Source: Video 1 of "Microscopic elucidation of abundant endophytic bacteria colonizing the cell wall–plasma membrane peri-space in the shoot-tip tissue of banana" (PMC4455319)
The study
The authors look for native endophytic bacteria (bacteria living inside a plant without apparent harm) in banana shoot tips. They stain thin, fresh, unfixed hand-cut leaf-sheath sections (about 50–100 µm) with fluorescent dyes and image them live.

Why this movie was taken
It is one of several confocal time-lapses of fresh tissue from field-derived suckers of banana cv. Grand Naine. The section is stained with SYTO 9 (green), a nucleic acid dye from a bacterial viability kit that targets live bacteria; it can also stain plant nuclei to some extent, so green signal alone does not identify a structure. No bacteria were added. Single panel, ×63 objective, 488 nm excitation. Captured over 30 s and converted to avi; the authors warn that such converted files play faster than real time. No clock or scale bar is visible in the frames supplied; the text at lower left in some frames is a copyright mark.

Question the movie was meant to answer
Where in the tissue is the SYTO 9 signal, and do any of the labelled particles move over time?

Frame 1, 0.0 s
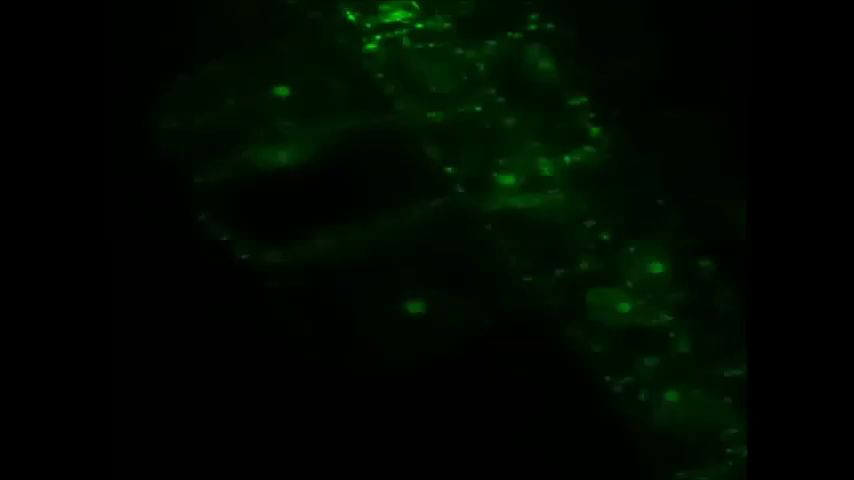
The tissue is living banana leaf-sheath, probably mostly parenchyma: walled cells in which a large vacuole normally presses a thin layer of cytoplasm, with its nucleus, plastids and mitochondria, against the wall. In plants generally, actin and myosin keep this layer streaming, while air spaces and wall junctions outside the membrane offer niches to endophytic bacteria. SYTO 9 crosses membranes and brightens on binding nucleic acid, so it can report bacteria, plant nuclei and possibly organelle DNA. In this tissue, however, the same group did not detect plastids or mitochondria with SYTO 9 until the cells were permeabilised (PMC4038436). The experiment asks where the labelled particles sit and whether they move by themselves, drift with the cytoplasm or merely jiggle.

At the start, SYTO 9 marks two size classes. A few larger, rounded bodies are well separated, and several lie inside a broader, fainter glow, so they are probably RNA-rich nucleoli inside nuclei. Many much smaller particles line cell margins like beads, densest in one bright cluster. An elongated dark compartment, probably a vacuole, though an air space is possible, has a faint rim carrying only a few particles. The peripheral particles could be bacteria or small organelles; this view cannot separate wall, membrane and cytoplasm, and one frame cannot show movement.

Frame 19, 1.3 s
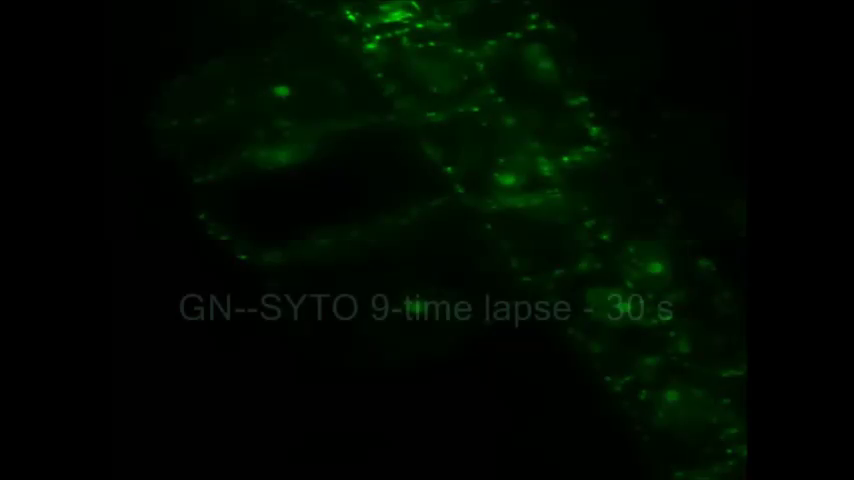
Most labelled particles hold their places along the cell margins, and no swimming or streaming is visible. The nucleolus-like bodies also stay put, so neither the tissue nor its contents shift detectably. Swimming bacteria, or organelles in brisk streaming, which in other plant cells can travel several micrometres per second, should be displaced even in this short time. However, only about two new views of the tissue fall in this interval, so slow creep would go unnoticed and the stillness is weak evidence that the particles are immobile.

The particles' arrangement is now easier to read, because the image sharpens rather than because more dye binds. SYTO 9 picks out single-file rows that outline neighbouring cells and converge where their boundaries meet, and a short row follows the outer end of the dark compartment. Such rows would suit organelles confined to thin cortical cytoplasm, or bacteria lodged along the wall or just inside the membrane; position alone still cannot decide.

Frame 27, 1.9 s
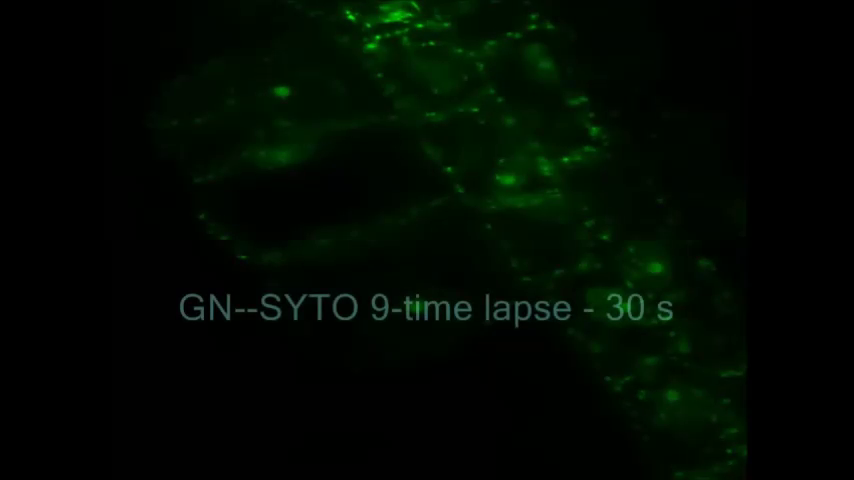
The small particles are not all at rest: just below the dense cluster, one SYTO 9-labelled particle edges along the cell margin toward its neighbour and narrows the gap between them by about a quarter. The neighbour holds its place, as do most other particles, including the row beside the inner end of the dark compartment, so this is an individual step and not a shift of the section. A loosely confined bacterium, a jiggling particle or an organelle creeping through cortical cytoplasm could do this.

Most of the other particles show no jiggle that can be made out, which would fit particles held by wall material or gelled cortical cytoplasm. However, only one new view of the tissue falls in this interval, so a back-and-forth tremble cannot be told from directed creep, and nothing yet shows whether cytoplasmic streaming is running or has stopped after cutting.

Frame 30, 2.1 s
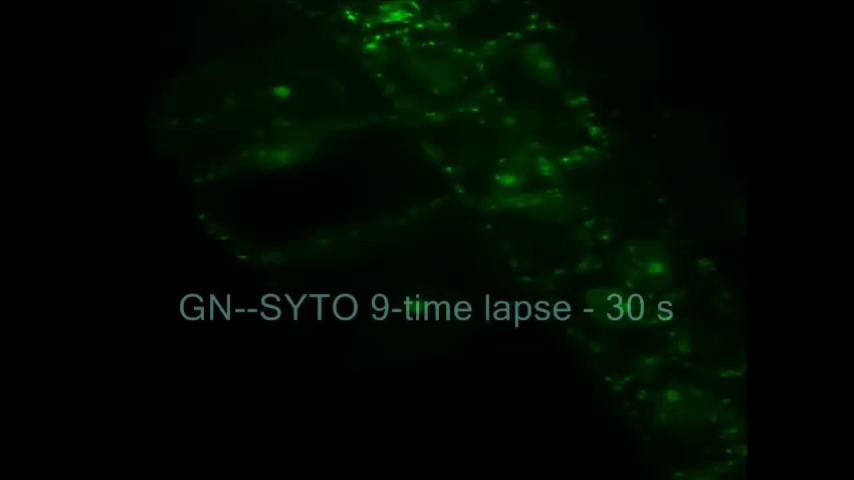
The tissue cannot be seen to change here, because no new view of it arrives in these 0.2 s; the unchanged positions of the SYTO 9-labelled particles and nucleolus-like bodies therefore test neither transport nor jiggling.

The arrangement itself is still informative. The particle row beside the dark compartment does not end where the compartment's inner end meets neighbouring cells; a sparser line of particles continues past that junction, apparently along the next cell boundary. This suggests that the particles follow borders shared by several cells, which fits both cortical organelles and bacteria at the wall, so their identity remains open.

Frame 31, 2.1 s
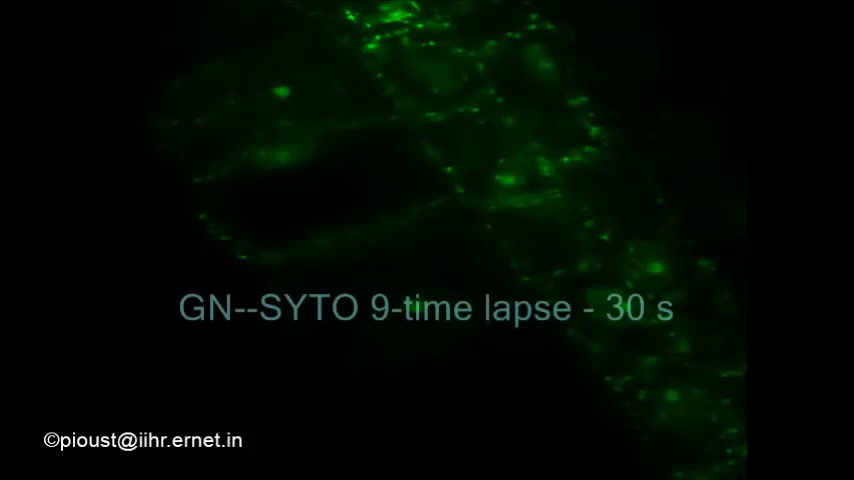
The tissue cannot be seen to change between these two nearly simultaneous moments, which repeat a single view, so the stillness says nothing about streaming, swimming or anchoring.

The short row of SYTO 9-labelled particles at the outer end of the dark compartment does qualify the earlier suggestion that particles follow borders shared by several cells. These few particles curve around an end that faces a region with no visible signal, so a labelled neighbour is not needed for particles to line a margin. That would fit organelles in the thin cytoplasm around a vacuole, but bacteria on an exposed wall would look the same, and an unstained or out-of-focus neighbour could lie beyond it.

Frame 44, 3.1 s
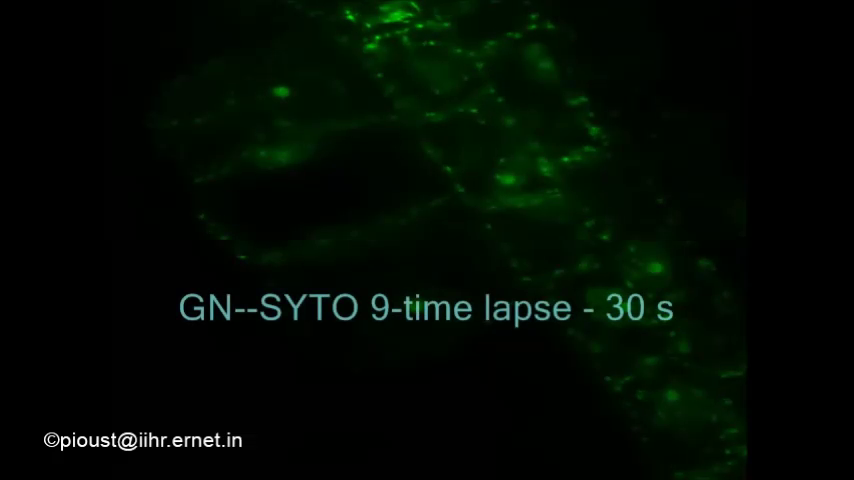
The cells show no bulk transport: SYTO 9-labelled particles keep their order along the margins and the nucleolus-like bodies stay in place, even though an interval of one second with two new views should reveal brisk streaming. Small individual changes do occur. The particle next to the junction on the compartment's inner boundary loses about a fifth of its brightness while the junction's own particle does not, and below the dense cluster the creeping particle stays close to its neighbour. Selective fading fits a particle slipping out of a thin focal plane, although bleaching of that particle is possible; neither swimming nor streaming is shown.

The nucleolus-like body near the inner end of the dark compartment sits just above a diffuse, weakly labelled band with particles along it. The band is probably a strip of cytoplasm, because SYTO 9 also binds RNA, although out-of-focus signal could look similar. If it is cytoplasm, organelles become plausible for the particles there, without excluding bacteria.

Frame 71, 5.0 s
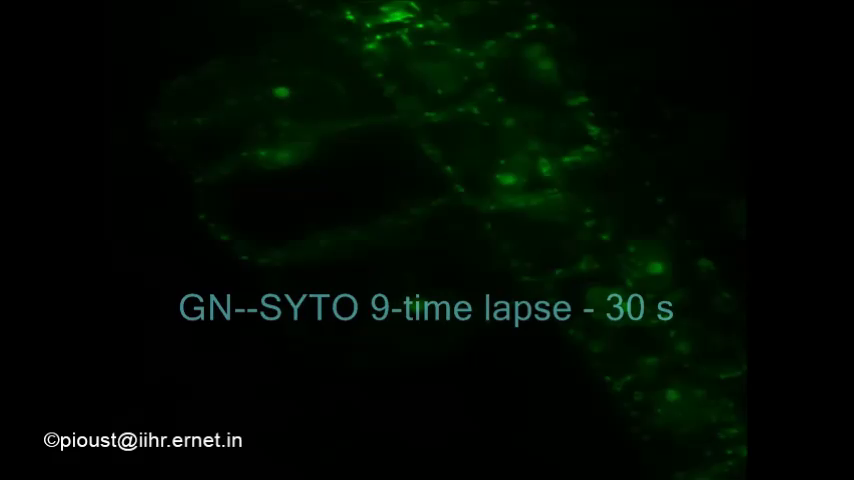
The cells still show no bulk transport, and the nucleolus-like bodies stay in place, but single particles keep changing. Below the dense cluster, the particle that was creeping toward its neighbour can no longer be told apart from it, so the two have met or overlap in depth. The particle nearest the junction on the inner boundary fades further, and one at the outer end of the dark compartment dims. These changes share no direction, so they fit jiggling or creep along the margins and passage through the focal plane better than swimming or streaming; compression may exaggerate the weakest ones.

The diffuse label is more informative. It forms a thin, continuous margin along the upper side of the dark compartment and thickens toward the outer end into a rounded glow that holds brighter bodies. This would fit a nucleus lying in peripheral cytoplasm that a vacuole presses thin, which makes an air space somewhat less likely. Out-of-focus signal from the neighbouring cell could look similar, and the small particles remain unidentified.

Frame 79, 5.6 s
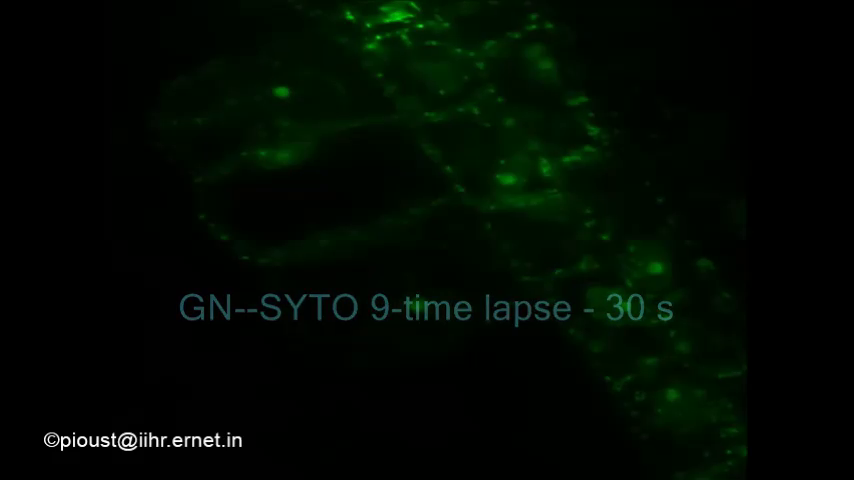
The cells show no detectable transport: SYTO 9-labelled particles between the dark compartment and its inner neighbours keep their order and spacing, and the paired bright bodies beside them stay put. Slight differences in sharpness have no direction, so they reveal neither swimming nor streaming. With about half a second and a single new view of the tissue, slow drift could go unnoticed.

The fading title does make a rounded, nucleolus-like body easier to see below the dark compartment, in an area that otherwise carries little signal; it was already there and has not just taken up dye. It is probably the nucleolus of a dimmer cell whose nucleus and cytoplasm are only faintly labelled. If so, the compartment's lower margin may be a boundary between two cells, and its faint band could include cytoplasm from both. This neither identifies the small particles nor places them inside or outside a membrane.

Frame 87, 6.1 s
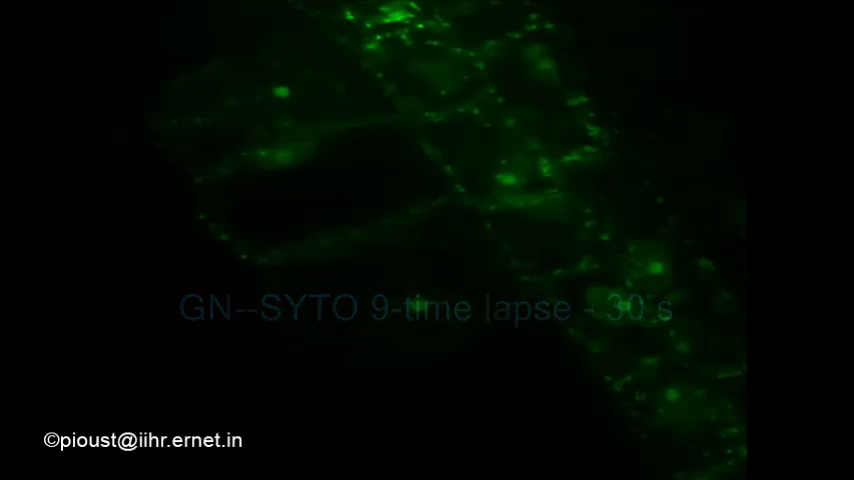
The cells show no detectable bulk transport over this half second: SYTO 9-labelled particles between the dark compartment and its inner neighbour keep their order and spacing, and most nucleolus-like bodies stay put. The exception develops slowly. As the title clears, the body in the dim cell lies about a quarter of its width nearer the inner tissue than at the start, whereas the other bodies have scarcely moved. That rules out sliding of the whole section and suggests a slow shift inside that cell. Only one new view falls in this interval, so slow creep of particles could be missed and they are not shown to be anchored.

The boundary at the compartment's inner end carries what looks like one main row of particles. If both adjoining cells had organelles in their cortical cytoplasm, two rows flanking the wall might be expected. A single row could therefore be organelles in only one cell, or bacteria along the shared wall. However, a thin or tilted wall could merge two rows at this resolution, so the particles' identity remains open.

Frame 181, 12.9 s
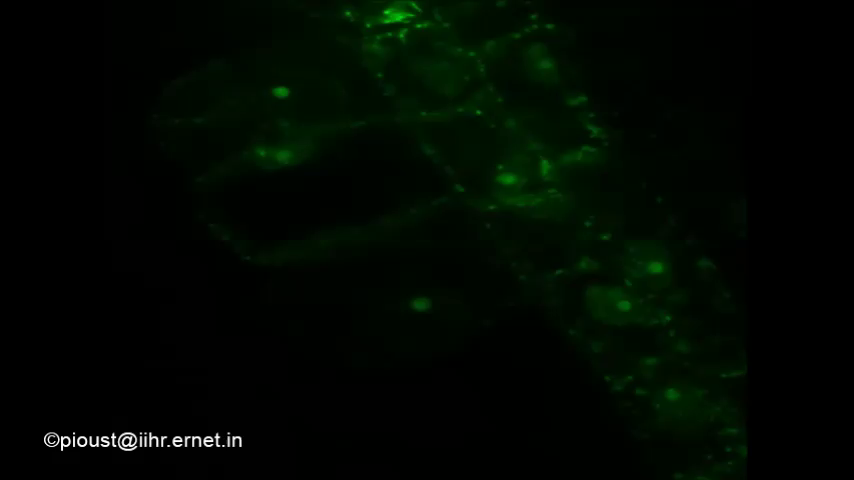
The small particles redistribute within cells that themselves stay still. Nucleolus-like bodies and cell outlines hold their places, so the section is not sliding. Meanwhile the SYTO 9-labelled row at the compartment's outer end fades, except that its corner particle creeps a short way toward the lower margin, and the particle next to the inner junction fades almost away. A small particle beside the inner neighbour's nucleolus edges toward it by about its own length, and short, elongated particles stand out along the diffuse band. These separate moves suggest creep or jiggling in peripheral cytoplasm or a fluid layer beside the wall, and weaken the idea that all the particles are anchored.

Focus contributes locally: the compact body inside the glow on the compartment's upper margin brightens and sharpens, as if that nucleus or its nucleolus were moving into the plane, while the other nucleoli do not brighten. The changes build gradually over views about 0.6 s apart; the jumps near 9 s and 13 s partly reflect compression. Organelles carried by actin and myosin, jiggling particles and motile bacteria all remain possible.

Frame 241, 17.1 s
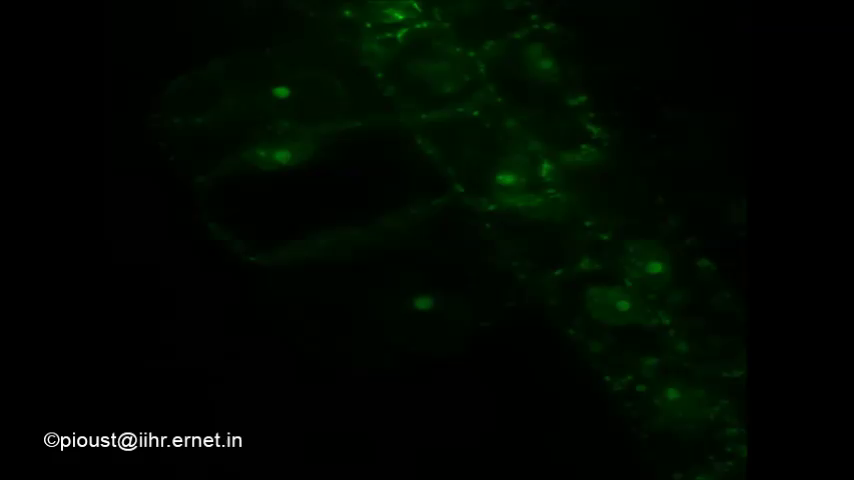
Individual particles now travel along margins of cells whose outlines stay fixed. On the boundary between the dark compartment and its inner neighbour, a SYTO 9-labelled particle separates from a stationary one and creeps steadily away from the junction, covering about two particle lengths. The small particle beside the neighbour's nucleolus reaches it and can no longer be told apart. Steady travel beside an unmoving particle is not bulk flow and is more directed than plain jiggling; an organelle on a cytoskeletal track or a bacterium in a confined layer could do it.

The dense cluster changes fastest: near 14 to 15 s its brightest mass loses about a quarter of its brightness, and separate rod-shaped particles become easier to see. Dense material probably left the focal plane or dispersed; the suddenness argues against bleaching. A bright streak on the inner neighbour's far margin also becomes diffuse, and the outer-end row stays faint. The nucleolus beside the compartment brightens further, so local depth changes matter too. New views about 0.6 s apart are enough to follow slow creep but not fast swimming.

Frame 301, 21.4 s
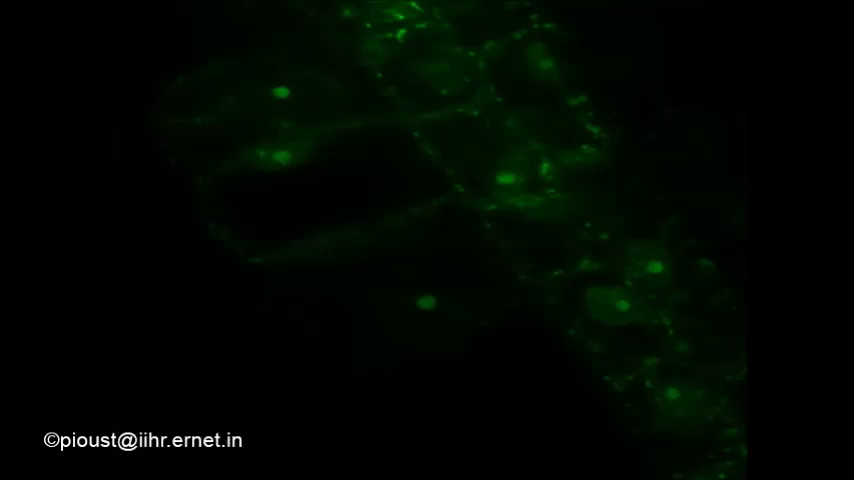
The cells keep their internal contents in slow, local motion. The nucleolus-like body in the dim cell edges toward the inner tissue by about a quarter of its width, while the other bodies stay almost in place. That rules out whole-section drift, and probably reflects movement of the nucleolus or nucleus in this cell, although local settling of cut tissue could do the same.

On the boundary between the dark compartment and its inner neighbour, the travelling SYTO 9-labelled particle continues in the same direction by roughly its own length, then slows and nearly halts by about 21 s; the particle it left behind and the one at the junction have not moved. At the compartment's outer corner another particle keeps creeping toward the lower margin. Movement along a margin that runs, slows and stops, at a different pace for each particle, fits an organelle travelling through cortical cytoplasm or a bacterium in a confined layer, and argues against brisk bulk streaming. Particle identity remains open.

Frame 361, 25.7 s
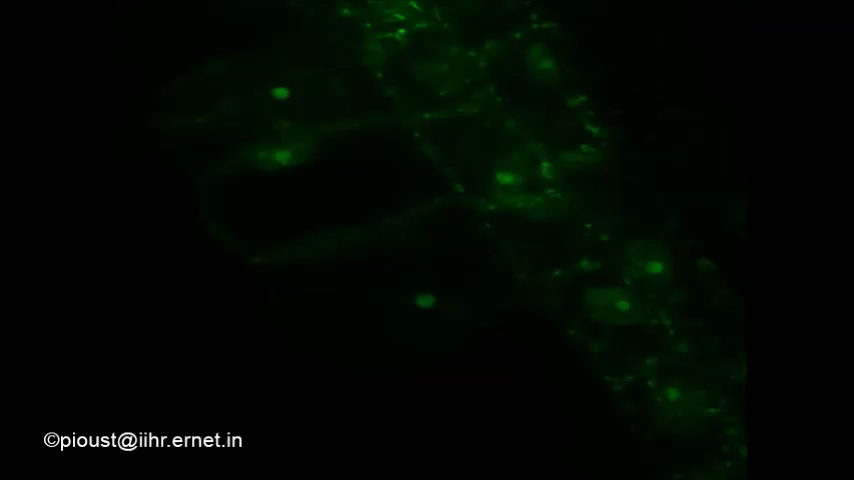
The cells' small contents keep moving locally while their outlines and the inner nucleoli hold still. On the diffuse band above the inner neighbour, a SYTO 9-labelled particle brightens by 23.6 s at the end nearer the compartment, close to where one had faded a few seconds before, so it has probably returned to focus rather than arrived from elsewhere. At about the same time the brightest particle farther along the band dims without sliding toward it. The dense cluster fades and its rods shift a little. These unlinked changes fit particles creeping or jiggling into and out of a thin focal plane, whether organelles in cortical cytoplasm or bacteria in a confined layer.

The particle that travelled along the compartment's inner boundary now stays where it stopped, so its run was a single episode and not continuous streaming. The dim cell's nucleolus-like body also pauses, keeping nearly all of the ground it had gained; a slow, uneven drift describes it better than a wobble about one place.

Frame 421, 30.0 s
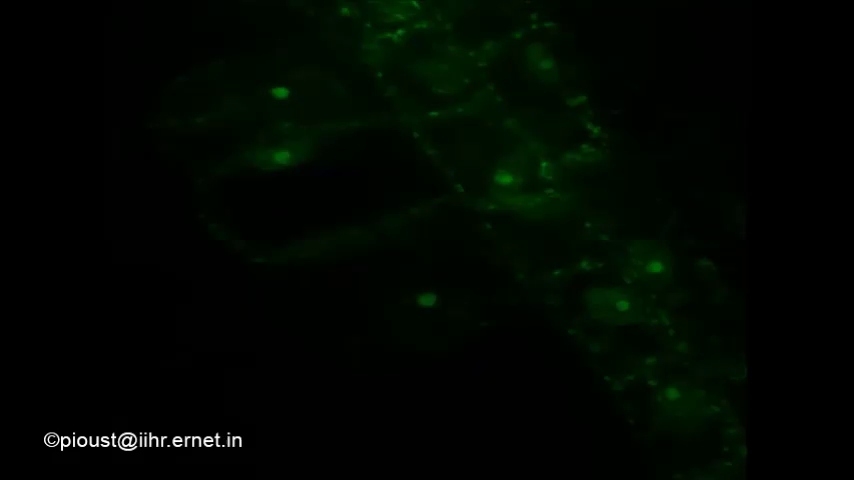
The small SYTO 9-labelled particles keep creeping or jiggling inside cells that hold their shape. On the band above the inner neighbour, the particle that had recently brightened edges away from the dark compartment by about its own length, while those ahead of it fade further. This short, individual step fits an organelle moving slowly through cortical cytoplasm, but a confined bacterium could do the same.

In the strip beside that cell's nucleolus, the diffuse label persists and particles at both ends of the strip stay where they were, so the strip itself is not flowing. Its central particles look blurred by the end, at least partly through compression. The particle that ran along the compartment's inner boundary remains where it stopped, and the dense cluster continues to fade.

The dim cell's nucleolus-like body moves toward the inner tissue again and now lies about one full width from where it began, while other nucleoli have shifted far less. The movie thus shows local particle movement and a slow drift of one nucleolus, but neither swimming nor bacterial identity.

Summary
Banana leaf-sheath cells were stained live with SYTO 9. Compact bodies, several within broader glows, are probably nucleoli in nuclei. Small particles line cell margins, probably in thin peripheral cytoplasm or along walls, around a dark space that is probably a vacuole.

The recording is live from the start, with a new view about every 0.6 s. In the first 5 s most particles held their places, but one below the dense cluster crept to its neighbour. Between 6.1 and 12.9 s, particles at both ends of the dark compartment faded and a few crept. From about 13 to 21 s, one particle ran along the compartment's inner boundary away from the junction, leaving a stationary particle behind, then stopped. Near 14 to 15 s the dense cluster lost about a quarter of its brightness. Meanwhile the dim cell's nucleolus drifted slowly, paused after 21 s, and ended about one full width nearer the inner tissue.

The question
Partly answered. The location is clear at tissue scale: SYTO 9 marks nucleoli, more faintly nuclei, and many small particles along cell margins, densest in the cluster (2.1 and 5.6 s). Whether those particles lie inside the membrane, in the wall or between cells is unresolved.

Some particles move. Most stay within about their own length, but a few travel farther, each with its own direction and pace (0 to 5 s; 12.9 to 21.4 s), while cell outlines stay fixed. That excludes section drift and bulk streaming, and the steady run is hard to explain by jiggling alone. Organelle transport and bacterial movement in a confined layer cannot be separated. The file lasts about as long as the stated 30 s, so playback may be near real time; without a scale bar, speeds remain guesses. If the dim cell's nucleolus is about 3 µm wide, the run was roughly 0.5 µm per second, near the low end of mean organelle speeds in tobacco-relative leaf cells (0.6–1.5 µm per second, PMC4591342). In banana leaf sheath the same group saw no plastids or mitochondria with SYTO 9 before permeabilising the cells (PMC4038436), which favours bacteria, but this movie shows neither bacterial identity nor swimming.

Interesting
1. The dim cell's nucleolus drifts by its own width while most others barely move (0.0, 17.1, 30.0 s). In a sharper companion recording of the same field, the upper and outer edges of its nucleus stay almost fixed, so it probably shifts within the nucleus; slow rotation of the nucleus is also possible. I am fairly sure of the displacement, unsure of its cause. Label the nuclear envelope and nucleolus, and compare with actin inhibition.

2. The nucleolus in the glow beside the compartment brightens by about a third between 6 and 17 s, while others do not. That nucleus or its nucleolus probably moved into the focal plane; confidence is moderate. Fast z-stacks would test it, and fibrillarin labelling with RNase on fixed sections would confirm that these bodies are nucleoli.

3. Small particles fade much more than compact bodies: their typical contrast falls by about 40% over the movie, the outer-end row by more than half, and well-focused nucleoli by about 5 to 15%. Steady bleaching probably contributes, but loss of focus must too where single particles vanish or the cluster drops suddenly. Confidence in any one cause is low. Fast z-stacks at varied laser doses could separate these, with mitochondrial, plastid and bacteria-specific FISH probes to identify particles.

